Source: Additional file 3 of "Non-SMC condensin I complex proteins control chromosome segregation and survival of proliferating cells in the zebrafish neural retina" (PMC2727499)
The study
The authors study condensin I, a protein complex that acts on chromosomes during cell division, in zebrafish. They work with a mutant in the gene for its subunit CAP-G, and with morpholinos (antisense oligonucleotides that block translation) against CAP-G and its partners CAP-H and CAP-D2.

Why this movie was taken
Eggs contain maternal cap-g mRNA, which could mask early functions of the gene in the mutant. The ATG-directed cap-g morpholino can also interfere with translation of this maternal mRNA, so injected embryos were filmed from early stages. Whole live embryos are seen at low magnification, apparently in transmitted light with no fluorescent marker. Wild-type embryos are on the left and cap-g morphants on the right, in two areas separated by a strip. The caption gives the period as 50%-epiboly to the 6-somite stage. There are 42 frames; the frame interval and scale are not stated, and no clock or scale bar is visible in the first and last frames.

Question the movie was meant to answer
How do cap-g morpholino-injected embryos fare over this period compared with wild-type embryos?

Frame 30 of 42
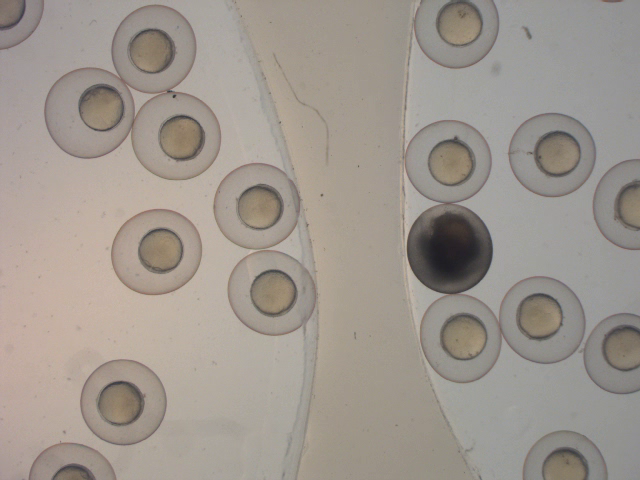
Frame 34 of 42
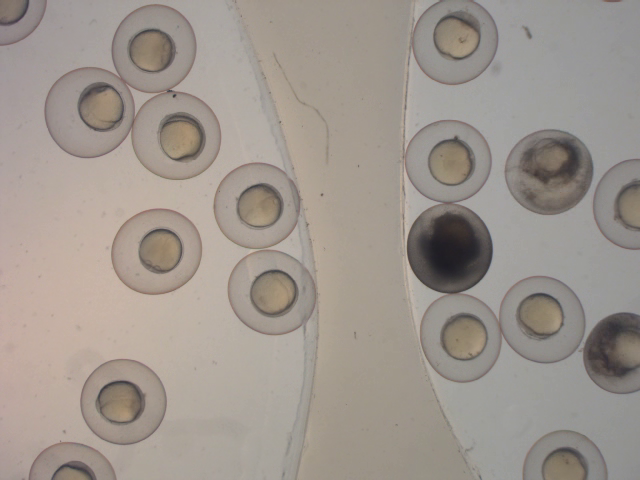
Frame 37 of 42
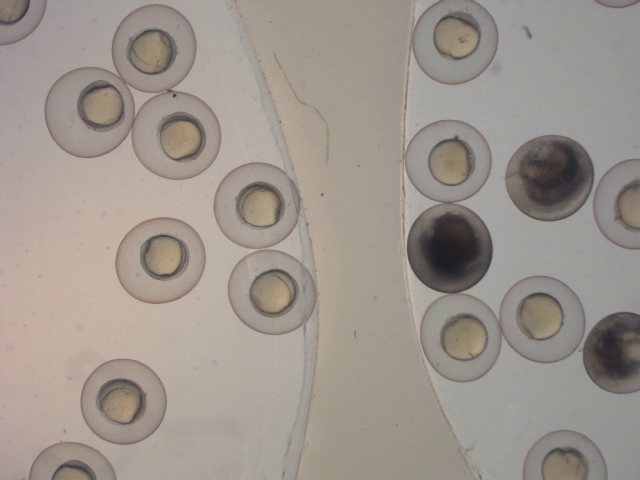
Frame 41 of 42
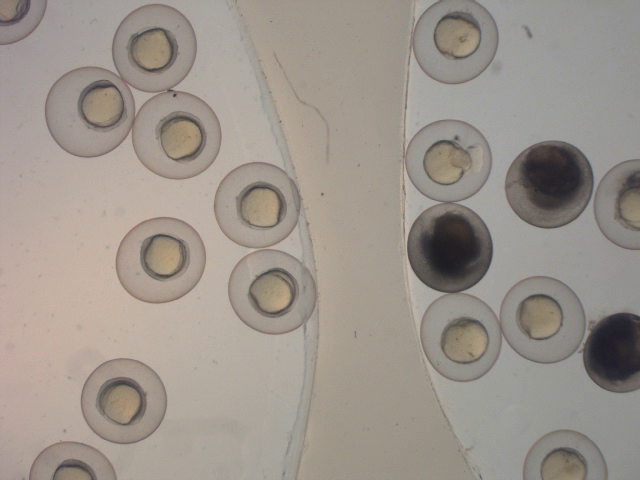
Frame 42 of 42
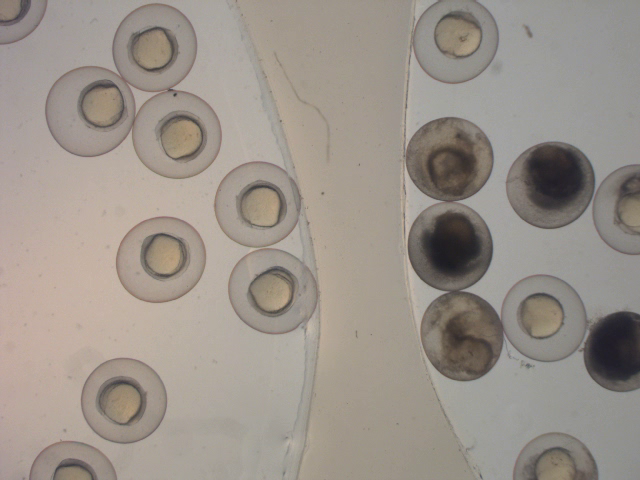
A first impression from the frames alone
A blister-like lifting of tissue, with yolk flattening beneath it, precedes rupture. Seen: the layer on one side turns thick and translucent, then lifts as a thin arched sheet, while the yolk beneath goes from round to flat to indented. Only then does material bulge out and a pale sheet float free. Inference: the yolk yields inward before it leaks, so something may be pushing on it: fluid gathering under the enveloping layer, a contracting axis, or swelling dying tissue. A failing epithelial water barrier is a specific possibility, because the outer layer protects embryos from dilute medium. The background on chromosome compaction does not predict this sequence. A tilted axis seen in profile could mimic part of it.

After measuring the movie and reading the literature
Embryo surface thickens, yolk dents, then it bursts
In one of nine condensin-depleted fish embryos the yolk flattens and dents under a pale cap that ends as a thin loose sheet before bursting, but normal embryos in the same movie also show flat or dented yolk as their bodies form, and three other depleted embryos burst with no such cap in the frame before.

The full sequence, flat yolk, dented yolk under a thin sheet, then rupture, is seen in one of nine visible morphants, one of six clear ruptures. Its cause is untested: the movie has no membrane label, fluid dye, death marker, isotonic condition or control morpholino.

The paper already reports that cap-g morphants die by yolk rupture between tailbud and 4 somites, also with p53 knockdown. The figures viewed, 1-5 and 7, show no rupturing embryo.

In the target the yolk edge away from the strip moves from about 17.5 px at frames 31-33 to 10.8 px at frame 39, while the opposite side stays at 21-22 px. A thin outer line stands over the dent in frames 38-40; a free pale sheet appears at 41. A yolk spot and surface debris stay still, so this is not rotation. But change begins before frame 36, and the outer contour moves out by less than about 1 px until frame 40. The space opens mainly because the yolk edge retreats.

Wild types show that much of this is ordinary. Six measured wild types reach 10.4-12.7 px of cap thickness against 12.5 px in the target, and at least four of seven have visibly concave yolk under forming tissue. My first version said that wild types never do this; that was wrong. Two results still set the target apart: its smallest yolk radius is below that of WT1-6 at frames 38-41, and no wild type shows the pale thin-walled space and free sheet.

Nor does a cap predict bursting. Three of six clear ruptures have none in the preceding frame, although the interval may hide a brief one. Two show a slower notch or pale tissue. Both intact morphants have caps about as thick, and in one a sheet at frames 33-36 disappears.

I favour normal axial or head tissue denting the yolk, followed by local tissue failure (about 60%). Dying tissue (about 20%) and fluid beneath a leaky enveloping layer (about 15%) remain. The space is darker than the medium, which weakens the fluid idea without excluding it.

The nearest opened paper is on grhl3, whose mutants rupture with a weak enveloping layer; EpCAM plus E-cadherin loss also causes lysis, and cofilin loss opens a gap below the layer. What is left as new is a description from one condensin-depleted embryo.

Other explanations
1. Fluid gathering under the enveloping layer after barrier failure (about 15%), untested. For: thin line, pale layer, free sheet, deeper yolk dent in the target; the first morphant to rupture makes a clear thin-walled bulge at frame 14. Against: in the target the outer contour barely rises and the space is darker than the medium; in (540,316) a sheet at 33-36 disappears without rupture; 3 of 6 ruptures have no cap in the frame before (sampling could miss a brief one). 
2. Swelling or disintegrating dying tissue without osmotic lifting (about 20%), overlapping the best reading. For: mitotic failure in gastrula morphants (Fig 4A). Against: no death marker; p53 co-injected embryos die alike, which limits only p53-dependent death. 
3. Rotation or tilt (about 3% for the target). Against: fixed yolk spot and debris. It does explain the sudden change in (457,32) at 30-31 and may explain part of (540,316) at 35-37. 
4. Injection damage or morpholino toxicity bears on cause and cannot be separated: there is surface debris on several morphants and no control-morpholino group.

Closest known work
PMC2727499 (source; passages read): yolk rupture in the same embryos; the shape sequence is not described. 
Nearest opened mechanism paper: PMC5730563: grhl3 mutants rupture at about 80% epiboly to tailbud, ascribed to weak EVL/YSL; grhl3 morphants have enlarged EVL cells. Differs: gene, earlier stage, vegetal site. 
PMC2700972 (opened): MZepcam + E-cadherin depletion disrupts EVL contacts and embryos lyse at mid-gastrulation. 
PMC3008747 (opened): cfl1 morphants have a gap between EVL and deep cells; no yolk rupture link in the passages read. 
PMC8248263 (opened): MZsyne2b blastoderm disintegrates before the end of gastrulation. 
PMC2652113 (abstract only): betty boop yolk bursts after marginal constriction. 
Left as new: a description, in one condensin I morphant, of a yolk dent and thin sheet before rupture; no mechanism.

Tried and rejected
Withdrawn from my first version: that wild types never show concave yolk; a check shows they do. Corrected: wild-type cap range 10.4-12.7 px, area change 11-21% over matched frames. 
Rejected: rotation in the target; outward blistering by more than about 1 px. 
Not decisive: cap brightness as evidence of fluid, since a surviving morphant is brighter. 
Unreliable: Hough circle sizes; one yolk spot near the moving edge; single-frame concavity jumps of 7-10 px, which are edge-tracking switches or en-face views (WT4 frame 36, WT6 frame 34, M_low 35-36, M_top 27); WT7 traces, off-centre or caught by the chorion.

